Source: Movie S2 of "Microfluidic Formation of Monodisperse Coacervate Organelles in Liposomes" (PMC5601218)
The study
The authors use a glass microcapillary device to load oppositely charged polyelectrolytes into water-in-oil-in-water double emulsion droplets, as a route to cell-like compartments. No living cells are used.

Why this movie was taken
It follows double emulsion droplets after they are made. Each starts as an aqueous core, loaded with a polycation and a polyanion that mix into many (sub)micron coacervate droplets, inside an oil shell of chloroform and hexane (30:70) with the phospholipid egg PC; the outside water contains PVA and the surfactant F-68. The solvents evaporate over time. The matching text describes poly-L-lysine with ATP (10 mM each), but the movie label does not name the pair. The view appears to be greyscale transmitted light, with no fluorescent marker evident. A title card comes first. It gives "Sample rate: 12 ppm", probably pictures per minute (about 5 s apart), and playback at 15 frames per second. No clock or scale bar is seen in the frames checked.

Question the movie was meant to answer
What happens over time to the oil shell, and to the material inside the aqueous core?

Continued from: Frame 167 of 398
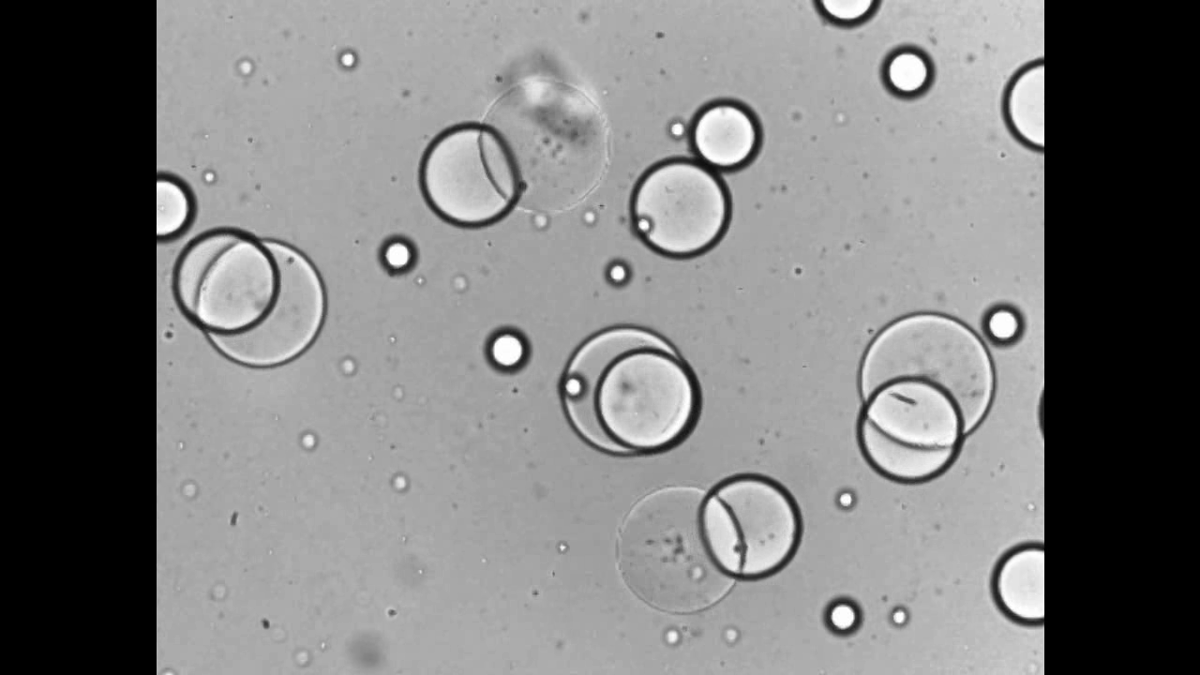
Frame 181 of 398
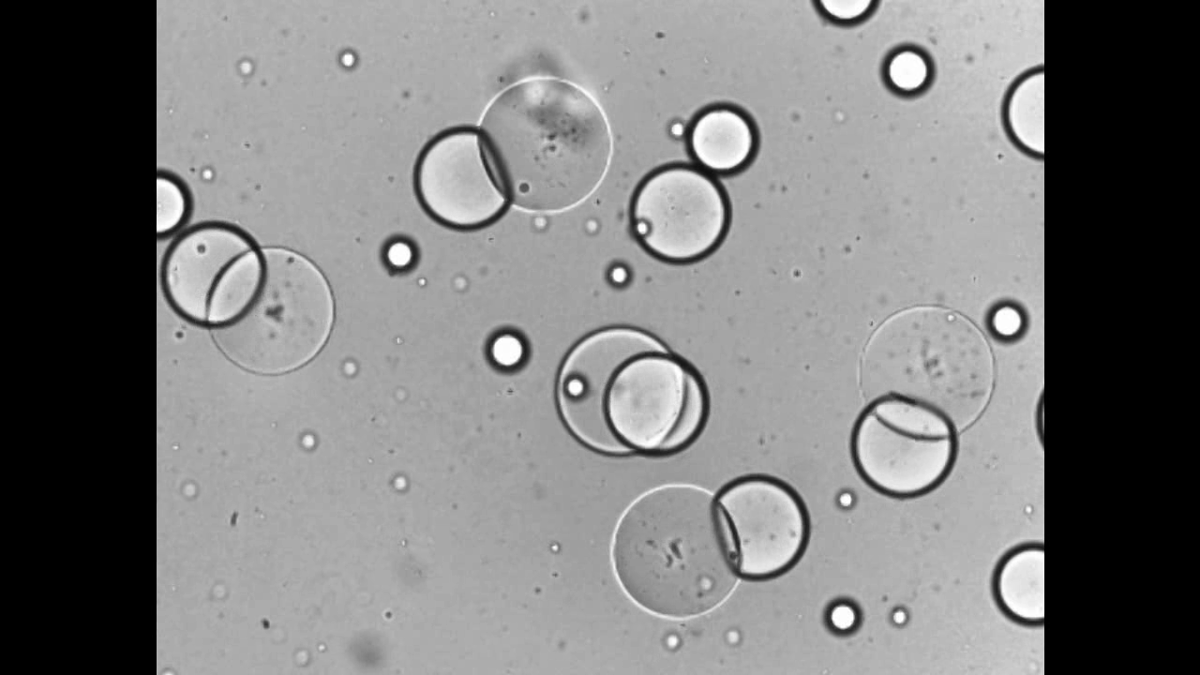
Dewetting continues in all five, with each oil bead pulling further off its core. In the two earliest, core and bead now overlap only in a narrow lens, about a quarter of the core's width, while both keep nearly the same size, so the contact patch shrinks but oil loss is minor. The left and right droplets reach the faint-rim stage, and the central bead now overhangs its core's edge.

The rims of the two earliest cores have turned from faint to bright, and in the left and right cores the coacervates sharpen as the rim fades. Both changes support a shift in height through the focal plane as the buoyant oil slides off the top, so rim contrast says little about film thickness.

The coacervates are gathering: in the bottom core, scattered specks draw together into a few elongated, branched bodies, and the left core holds a lobed cluster. Settling in the curved bottom probably brings them into contact. Simple liquid droplets would round up after fusing, so these look like touching droplets, or slowly relaxing viscous ones; none has become a single droplet.

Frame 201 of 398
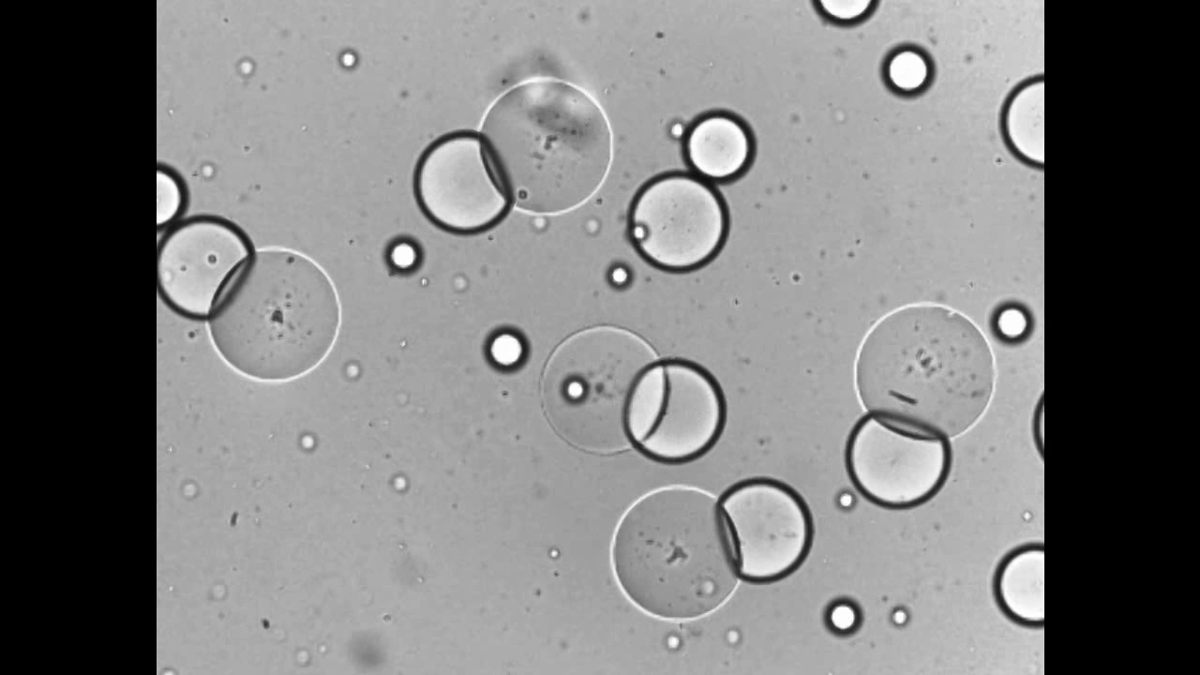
Dewetting is slowing but has not stopped. In the two earliest droplets the narrow overlap between core and bead shrinks by only about a tenth over 20 frames (about 50 s at 2.5 s each). The left and right beads withdraw mostly in the first half, then slow near the same geometry, while the central one still slides outward. This convergence suggests that the same balance of interfacial tensions sets the path in every droplet, with the core still bulging into its attached bead. The slow closing may follow a contact angle that still rises as solvent leaves the lipid-coated interfaces, as shown for hexanol-paraffin shells (PMC13014223), or viscous drag. In that system full detachment needed an outside force.

The left and right rims turn from faint to bright and the central rim now fades, repeating the earlier order and supporting a height shift through focus.

The coacervates keep gathering: the bottom core's branched bodies draw into one lobed cluster beside smaller specks, and the left cluster compacts slightly. Contact now seems easier than rounding, perhaps because the coacervates are viscous. Every core with a clear view still holds several bodies.

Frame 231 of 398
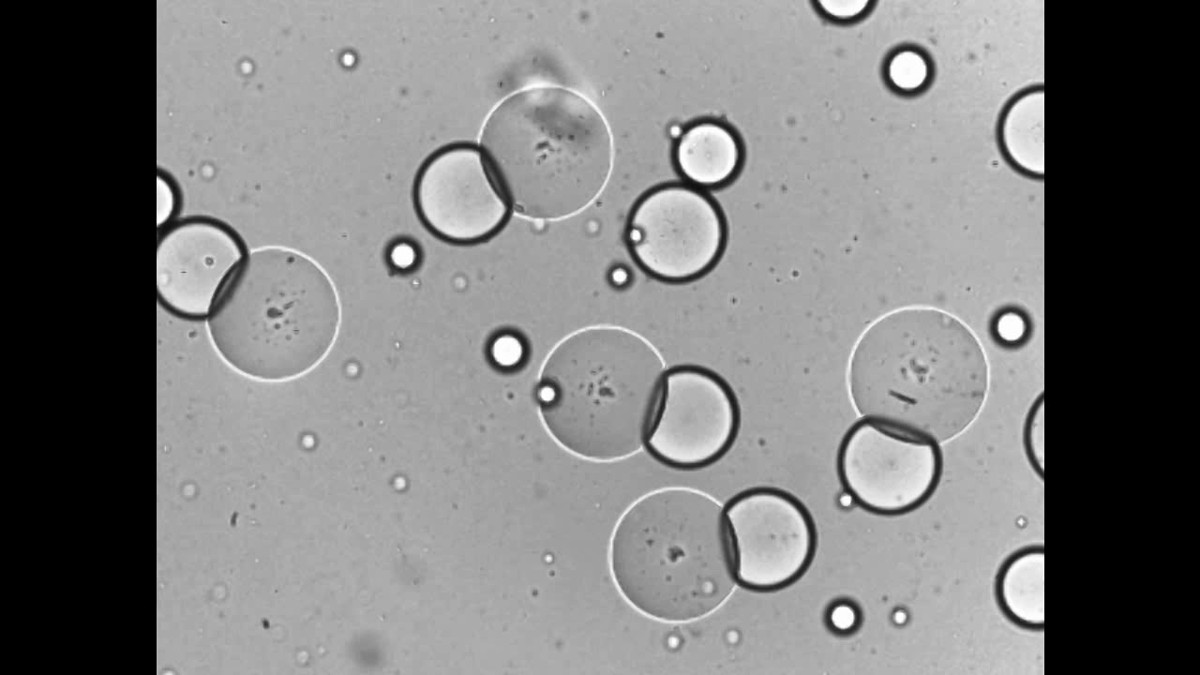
Dewetting has now brought all five droplets close to the same arrangement: an exposed aqueous core with an oil bead held at one side. The central bead, last to start, slides outward mainly in the first half of the interval, then slows with a narrow overlap like the others. The other four keep withdrawing slowly, their overlaps narrowing by roughly a tenth or more in 30 frames (about 75 s). The droplets therefore follow one course, but none has clearly settled at a fixed contact angle. Bead size barely changes, so solvent loss remains minor. The central rim turns bright as its coacervates sharpen, supporting the height shift through focus.

Attention now shifts to the coacervates. The bottom core's branched cluster contracts into a more compact body, and larger lobed bodies form among the specks in the left and central cores. Such rounding suggests slow, viscous fusion rather than rigid aggregation, although tighter packing or reorientation could look similar. Separate specks remain in every core.

Several droplet pairs and core-free oil droplets drift slowly, probably with a weak flow unrelated to dewetting.

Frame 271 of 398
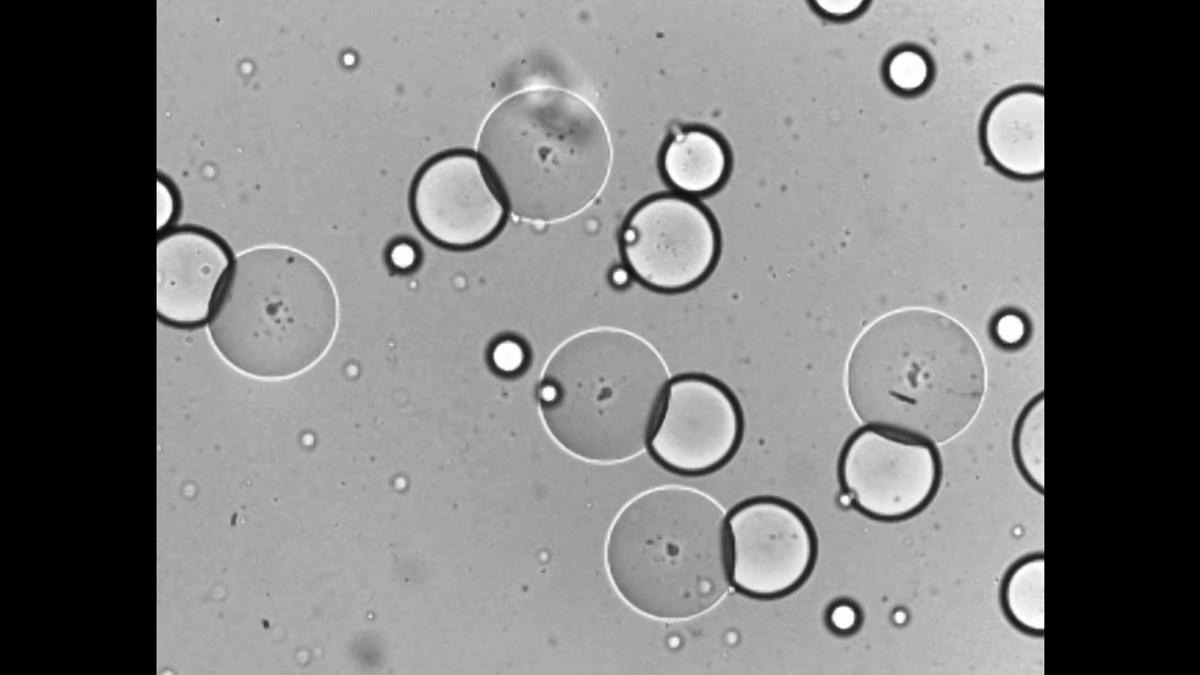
Coalescence is now the most visible process: in most cores the coacervates gather into one dominant body, while the oil continues to withdraw slowly. The change is clearest in the central core, where scattered, branched specks become a single compact, slightly elongated body with a few small neighbours. The bottom core's lobed cluster rounds into a smooth-edged body with small satellites, and the left and top cores also consolidate but keep several specks. Rounding over about 100 s (at 2.5 s per frame) favours slow fusion of viscous liquid, driven by interfacial tension, over rigid aggregation. Fine droplets could also lose material to larger ones, but clustering came first, so contact and merging probably dominate.

The right core lags: its cluster tightens midway, then becomes more elongated and lobed, so close packing there did not mean completed fusion.

Oil beads stay attached, but their overlap with the cores narrows by about a fifth, so dewetting is slow rather than finished. Core widths hold nearly constant. The cores therefore show no gross swelling or collapse, consistent with a sealed film, though its permeability is untested.

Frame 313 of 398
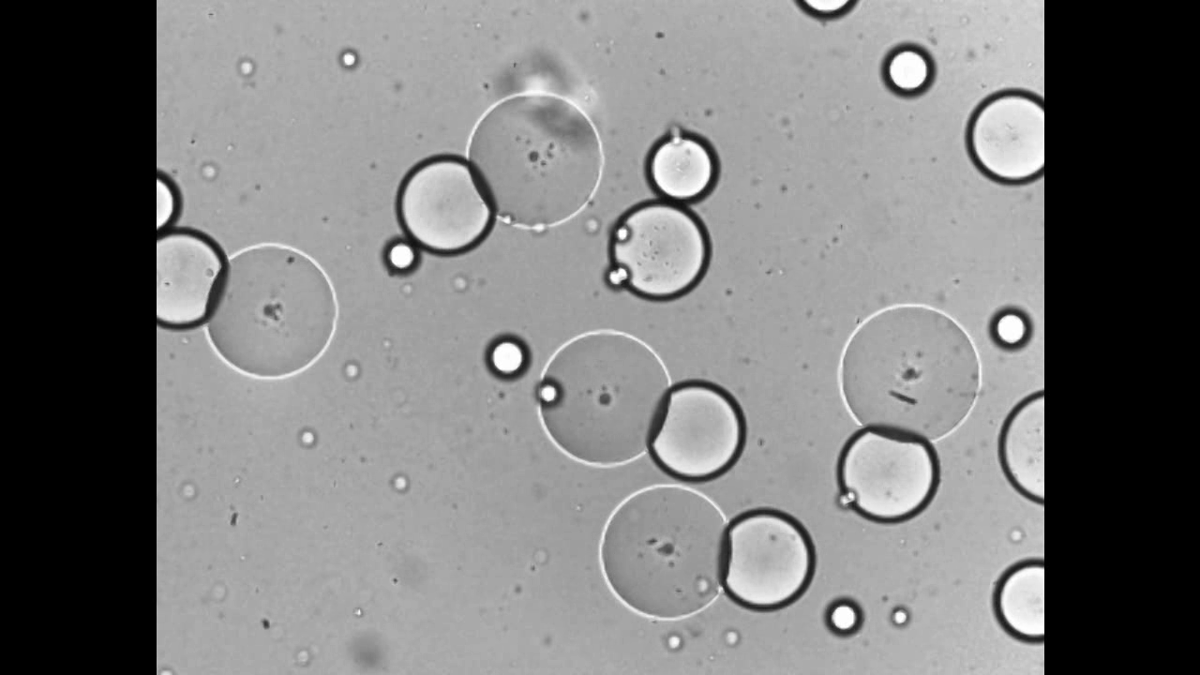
Coalescence continues as repeated rounds of capture and rounding. In the central core, the largest neighbour touches the round main body, joins it as a lobe and is absorbed over about 20 frames (50 s), leaving one round body with a few small, separate neighbours. The remaining neighbours were either there already or have settled in or grown large enough to resolve, so the core is not yet down to a single coacervate.

The top core's lobed body becomes round within about 20 frames (50 s at 2.5 s each), but stays ringed by separate specks. Such relaxation strengthens the case for liquid fusion driven by interfacial tension over rigid clumping. The lagging right core draws its branched cluster into a more compact body late in the interval, whereas the bottom core's smooth body becomes lobed again as neighbours crowd it. The left core stays irregular, so the cores are not synchronised.

Core widths hold steady while the overlap with each oil bead narrows by about another fifth, so coalescence and slow dewetting run side by side.

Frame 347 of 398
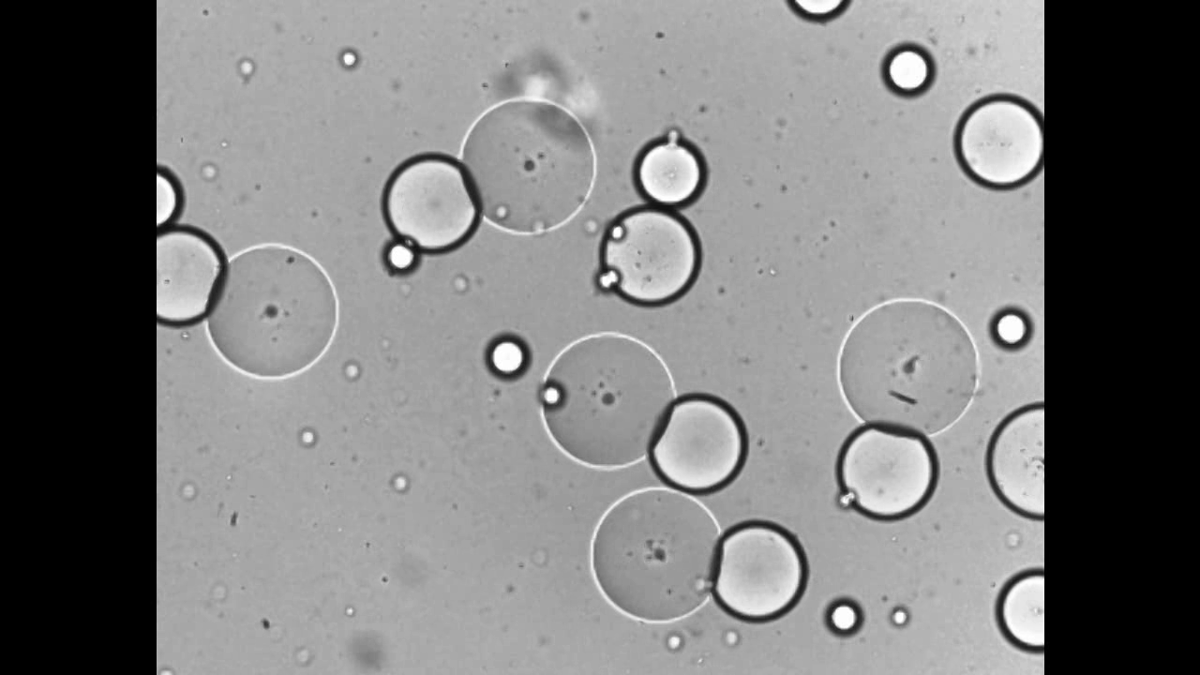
Coalescence now runs a full capture, fusion and rounding cycle in the top core. Some of the separate coacervates ringing its main body close in and touch it, form a lobed, elongated body, and relax to one round body within about 6 frames (roughly 15 s at 2.5 s each), leaving only small satellites. The left core's long-irregular cluster also compacts into a single round body. These sequences make rigid clumping unlikely there, and suggest that bringing droplets together often takes longer than the final rounding.

The central core's main body stays round while small satellites stay beside it unmerged; a thin film of solution between droplets may delay fusion. The bottom and right bodies each round up midway, then turn lobed or tailed again as further satellites press against them, so they are still collecting material.

Cores keep their widths, while the overlap with each oil bead narrows by about another fifth. The central bead also swings slightly around its core without separating, so the contact is mobile and still slowly shrinking.

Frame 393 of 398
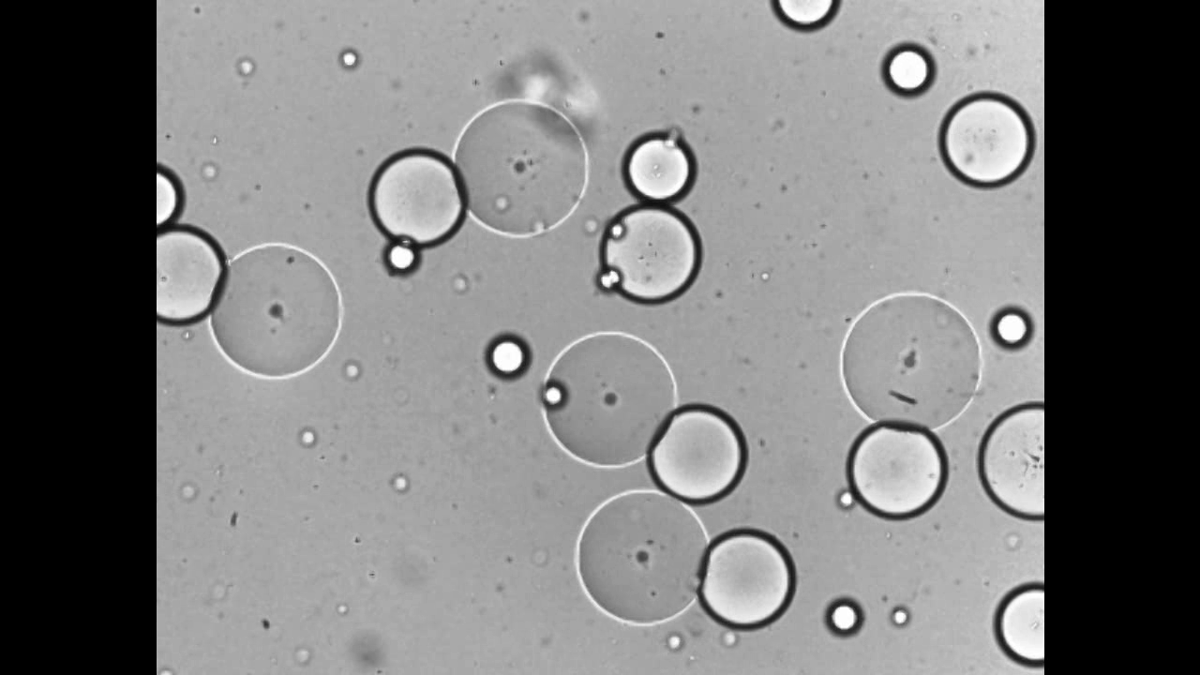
Coalescence completes another round in two cores, bringing the system close to one coacervate per compartment without fully reaching it everywhere. In the central core, satellites that had stayed unmerged close in, attach as lobes and are absorbed, leaving one round body with only a faint, small neighbour. The earlier stall there was therefore a delay, probably slow drainage of the solution between droplets, and not a permanent barrier. The bottom core's lagging cluster also draws into a lobed body, then rounds up beside a few small satellites, again as a viscous liquid would.

The left body stays compact, and the top core's satellites drift closer around its main body. In the right core a small satellite repeatedly touches a round main body as a tail, stands apart midway and then touches again. Delayed merging of that partner explains the tailed shape better than a solid body.

The oil beads swing and drift but stay attached, while their overlaps with the cores narrow by about a quarter over this interval (about 115 s). Dewetting is therefore still closing the contact; the cores stay intact, and whether a single bilayer bounds them remains untested.

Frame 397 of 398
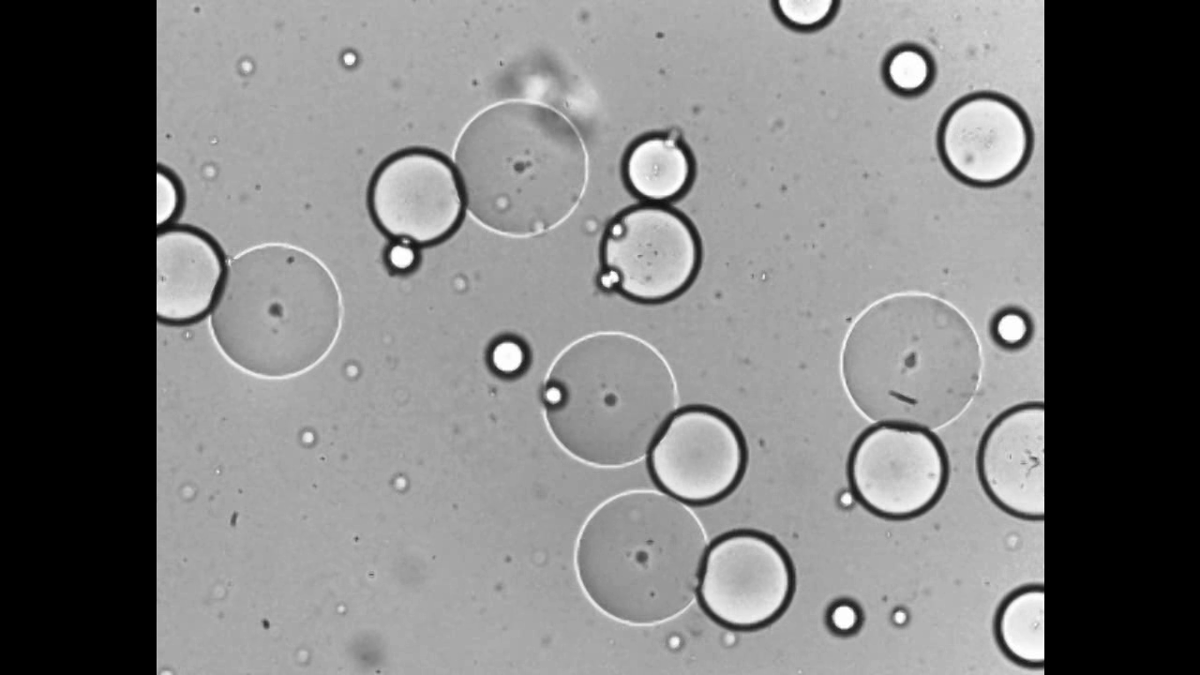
The system changes little over this last interval, which spans only about 10 s (at 2.5 s per frame). Each aqueous core keeps its width and its attached oil bead. The overlap is now narrow, less than a tenth of the core's width, and has been closing slowly, so this short stillness does not show that the interfacial tensions have reached balance.

The coacervates also hardly change. The central core still has one round body with a faint, small neighbour, and the left and bottom cores each keep one dominant body plus small satellites. In the top core one satellite now touches the main body without yet fusing. The right core's body is still teardrop-shaped, probably with a small coacervate only partly merged.

Across the movie, then, the oil shell dewets into an attached bead while the core survives, and the coacervates, mostly later, gather and fuse toward one per core. The central core comes closest to that endpoint. A lipid bilayer and the coacervates' composition remain untested here.

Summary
An aqueous core containing coacervates is wrapped in a lipid-carrying oil shell, and interfacial tensions rearrange both. Times run from the droplets' first appearance (frame 75). Each picture is held for two movie frames, so at 12 pictures per minute one frame is about 2.5 s and the recording covers about 13.5 min. All five shells start even and keep nearly the same visible thickness until they fail. They collapse individually between about 1 and 3 min (by frames 105-147), each within about 5-10 s. The oil then slides off each core as a bead, quickly until about 5-6.5 min, then slowly to the end. In the four droplets measured best, the overlap falls from about a quarter of the core's width to less than a tenth. Core widths hold, so the cores survive.

Coacervates start as scattered specks, probably settle toward the curved bottom, then cluster, mainly from about 4.5 min. Repeated capture, fusion and rounding leaves one dominant body in most cores by about 8-11 min. By 13.4 min the central core has one round body with a faint, small neighbour, and the right body is teardrop-shaped.

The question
The movie answers the question partly. The shell's fate is clear: it dewets from an even layer (frame 75) through an overhanging cap (frames 135-167) to a bead still attached at one side but with a shrinking contact (frames 271-397). Inside, many coacervates gather and fuse into fewer, larger ones (frames 231-393), with one complete fusion and rounding sequence in the top core before frame 347. A single coacervate is nearly reached in the central core (frames 393-397); the others keep satellites or an irregular body. In pore-containing liposomes, poly-L-lysine/ATP coacervates likewise fuse toward one per vesicle (PMC6470218). The movie does not show that a single bilayer bounds the cores, that the bead detaches, or what the specks contain.

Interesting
First, the beads' contact with their cores keeps shrinking to the end, while bead volume and the width of a core-free oil droplet stay nearly constant. Tilting of the bead cannot explain it alone, because the visible length of the contact shortens too. A contact angle that rises as a little solvent leaves is a good candidate: in hexanol-paraffin shells, solvent removal drives this change, and full detachment needs an outside force (PMC13014223). I am confident of the narrowing, less so of its cause; side-view imaging with controlled evaporation would test it.

Second, neighbouring shells collapse up to about a minute and a half apart, without visible thinning at their sides. This suggests a local threshold, perhaps in the film under the core or in lipid content. The timing is clear, the threshold a guess. Interferometric thickness measurements from below, and shells with graded oil volume or egg PC content, would test it.

Third, the top core's body rounds in about 15 s once its partners join, while a satellite of the right core touches the main body, stands apart and touches again for a minute or more. The main body is round in between, so slow drainage of the solution between droplets is a likelier cause than solidification. Photobleaching recovery of labelled polycation, plus added salt, would test fluidity. Floor debris must be excluded: the rod under the right core stays fixed as that core drifts.

